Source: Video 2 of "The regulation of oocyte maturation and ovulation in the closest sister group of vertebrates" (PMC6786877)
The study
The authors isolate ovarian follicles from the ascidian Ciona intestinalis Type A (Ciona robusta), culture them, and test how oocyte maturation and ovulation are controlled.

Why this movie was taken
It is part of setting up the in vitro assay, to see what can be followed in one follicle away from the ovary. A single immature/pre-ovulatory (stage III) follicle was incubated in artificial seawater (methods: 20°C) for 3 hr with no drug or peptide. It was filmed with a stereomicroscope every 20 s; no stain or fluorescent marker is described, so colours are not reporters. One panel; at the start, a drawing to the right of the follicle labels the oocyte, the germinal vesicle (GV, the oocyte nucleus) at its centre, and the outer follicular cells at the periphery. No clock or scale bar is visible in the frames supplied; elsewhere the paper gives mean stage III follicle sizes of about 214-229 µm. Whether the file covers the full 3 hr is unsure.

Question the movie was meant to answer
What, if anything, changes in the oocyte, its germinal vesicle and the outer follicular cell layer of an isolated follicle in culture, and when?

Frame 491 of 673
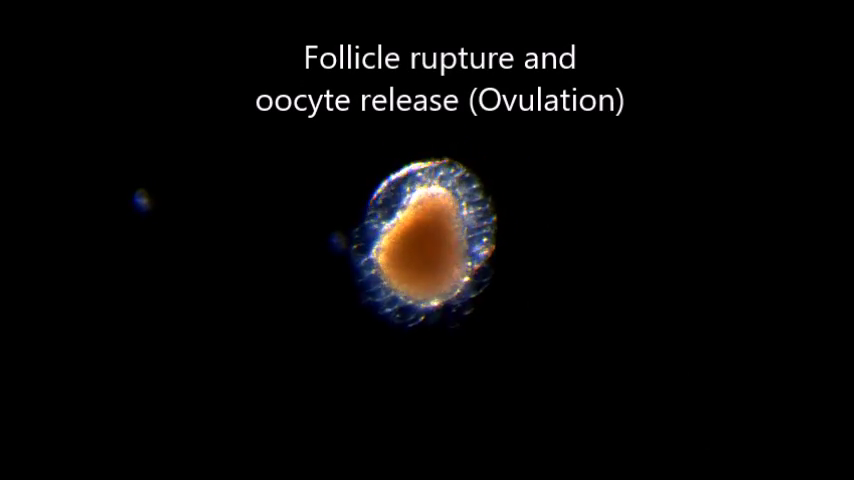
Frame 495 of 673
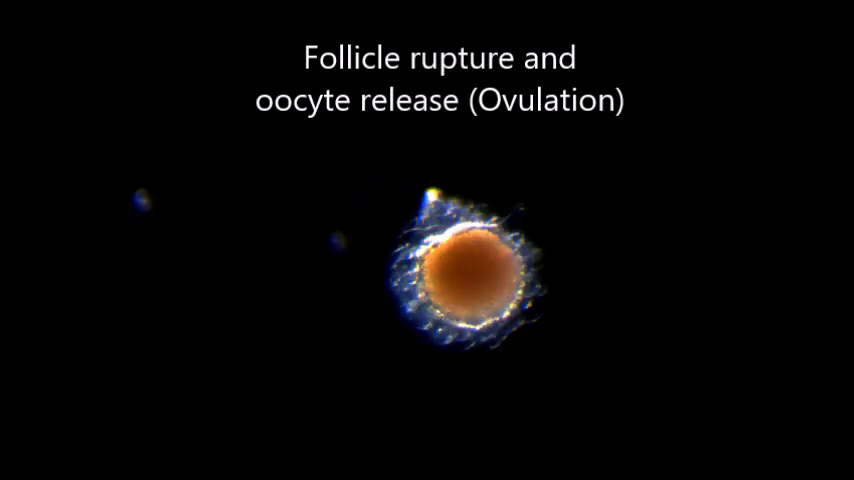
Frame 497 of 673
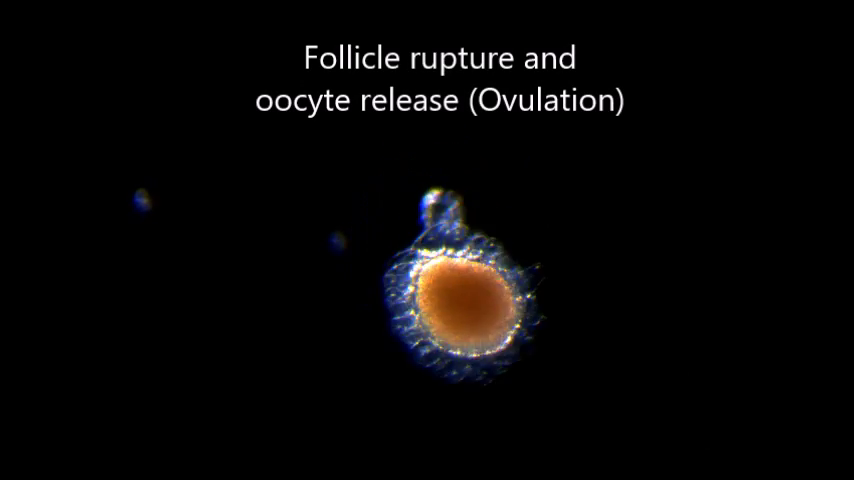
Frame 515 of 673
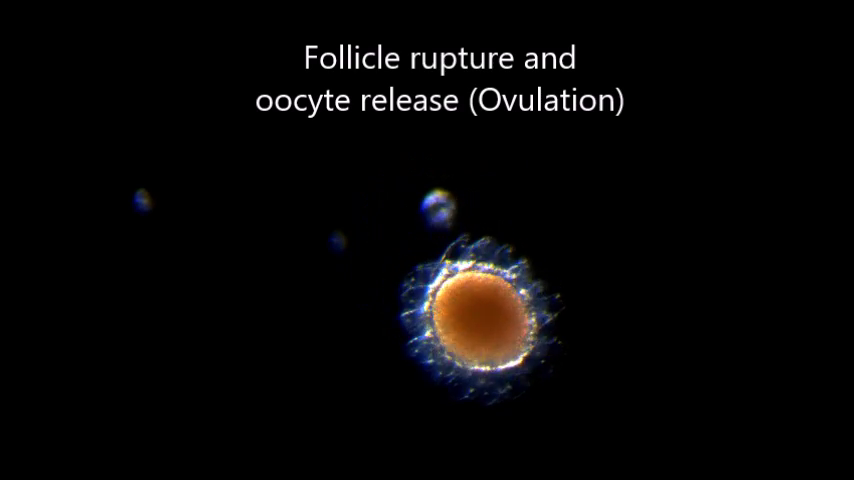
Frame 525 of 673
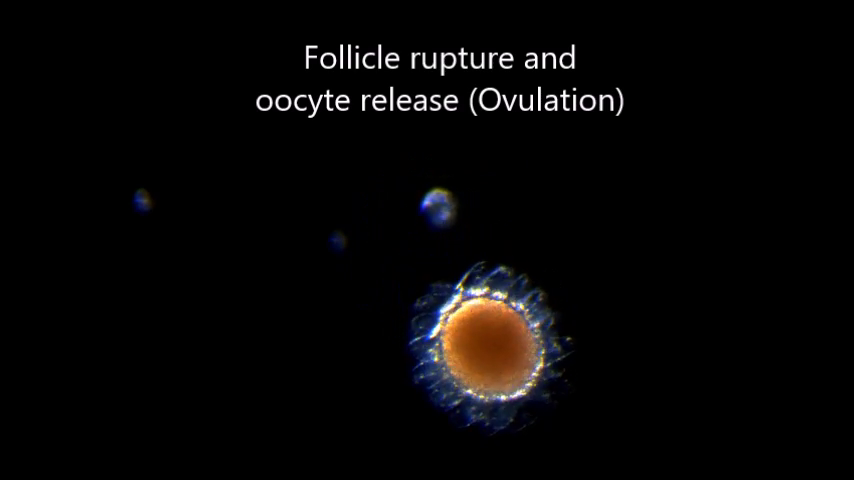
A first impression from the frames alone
The outer layer collapses to a ball about a fifth of the follicle's original diameter, then stays that size. Seen: a rim that enclosed the whole follicle becomes a knot at 495, a hollow necked pouch at 497 and a compact ball by 515-517. By eye its diameter is about a fifth of the original, so its enclosing surface is reduced to a few percent. Inference: flattened cells must thicken, fold or pile up very strongly within minutes. Such extreme shrinkage suggests high prestress or an actomyosin purse string, and it resembles an epithelium losing its load. Whether the sheet was partly lost by tearing is unknown.

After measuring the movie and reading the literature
Emptied follicle layer shrinks to small ball
When a sea squirt egg slips out of its outermost cell layer, the emptied layer shrinks to a ball about a quarter of its original width in the one follicle filmed closely, which the source paper already shows and describes as the layer having "shrank".

What drives this collapse is not tested here: no force, cell count, sheet thickness or myosin was measured, and sizes come from one follicle. The event itself is real, and the source paper already reports it.

An ascidian egg leaves by slipping out of a thin outer cell layer while keeping its inner follicle cells. The first reader noted that the emptied layer collapses to a small ball and stays that size. The intact follicle measures 153 px and the detached ball 39 px, a quarter rather than a fifth, leaving about 6% of the enclosing surface. The ball changes little: 39.4 px at frame 513, 37.7 px at 671. It can be followed from the retreating rim through a cap (493), a knot (495) and a necked hollow pouch (497-501) to a separate ball at 513. It is not debris or a splice.

The opening grows faster and faster, from about 25 degrees at 421 to 148 at 491, read by eye on polar views; about 55% of the surface then remains, and almost all of that goes within a few file frames. An automatic edge measure failed. Meanwhile the oocyte is drawn out to aspect ratio 1.68, is notched beside the rim, and is round at 493. I infer that the layer is under tension and snaps as its edge nears the widest part of the egg; at 491 one edge is there and the other is about 30 degrees short, so the fit is approximate. Stored tension, active contraction and a purse string cannot be separated. Loss of part of the sheet is also open: a solid ball of this size holds the whole layer only if it averages about 0.4-0.6 um thick, although no torn pieces were seen.

A remnant appears at 2 of 2 other isolated follicles that ovulate and 0 of 2 that do not (Videos 3 and 4). It looks looser there, becomes hazy in Video 4, and its size is poorly defined, so a tight, stable ball is not general. Video 1 cannot show it.

Figure 1C marks the ball with an arrow, its drawings show the layer retracting into it, and its legend says the layer 'was ruptured and shrank after ovulation'. Figure 6 assays such remnants for collagenase. The passages read offer collagen digestion as the cause of rupture and no shrinkage ratio. In mouse follicles a blebbistatin-sensitive contraction precedes rupture, but in another tissue and over hours. What remains new is a number and a time course from one follicle.

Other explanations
(1) The ball is only part of the sheet, the rest torn off or left on the egg. For: the tight volume budget. Against: one continuous retreating rim, no fragments seen released, no smooth rim left on the egg at 515; thin transparent pieces among the inner follicle cells could be missed. About 0.25. (2) Passive peeling, with oocyte and inner follicle cells pushing out and the sheet limp. Against: a limp bag would not shrink to 6% of its surface in a few frames; inner cells do splay outward and may help. About 0.12. (3) A purse string at the free edge. For: notch at the rim (483-491) and necked pouch (497-501). Against: uniform tension gives the same shapes. About 0.25 as a contributor; not testable here. (4) Collagen loss lets cells round up together; plausible as the trigger from the paper's MMP evidence and compatible with the main reading. (5) Debris, splice or focus artefact. Against: the ball is continuous with the sheet at 493-511, no identical kept frames. Below 0.02. Rivals overlap, so these do not sum to one.

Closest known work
Nearest: PMC6786877 (opened), the same event, stated and drawn; it does not measure it or explain its mechanics. What is left as new is only a number (ratio about 0.25), an accelerating time course and the volume bound, in 1 follicle. PMC11567896, mouse ex vivo ovulation (opened): smooth-muscle contraction precedes rupture and is reduced by blebbistatin or Y-27632; differs in tissue and in spanning hours before rupture. PMC4608792, Drosophila rupture assay (opened): MMP2-dependent rupture with residual follicle cells staying as a corpus luteum; no collapse measurement in the passages read. PMC8149874, Ciona cionin (opened): scores outer-layer rupture; no shrinkage in the passages read. PMC8936170 (opened): only reference titles matched. PMC11434234, post-ovulatory granulosa-layer stiffening (abstract only).

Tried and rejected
An automatic roughness measure for the rim edge gave no clean trend (angles with roughness above 1 px run 91, 97, 130, 149, 118, 134, 83, 72, 100, 143, 100 for 381-493), so edge angles were read by eye from the polar views. A relative-threshold ball area failed in many frames because the ball is uneven (zeros); fixed thresholds were used. Remnant size in Videos 3 and 4 depends on threshold or could not be segmented. One late-frame crop in a check missed the ball before 575. A splice or repeated frames: rejected. Exact size constancy as a general rule: rejected, since the Video 4 remnant becomes hazy. A strict equator rule: only approximate. Searches for an ascidian mechanical account found none in the open collection. Cannot be run here: cell count, thickness, F-actin or myosin label, blebbistatin or ATP depletion.

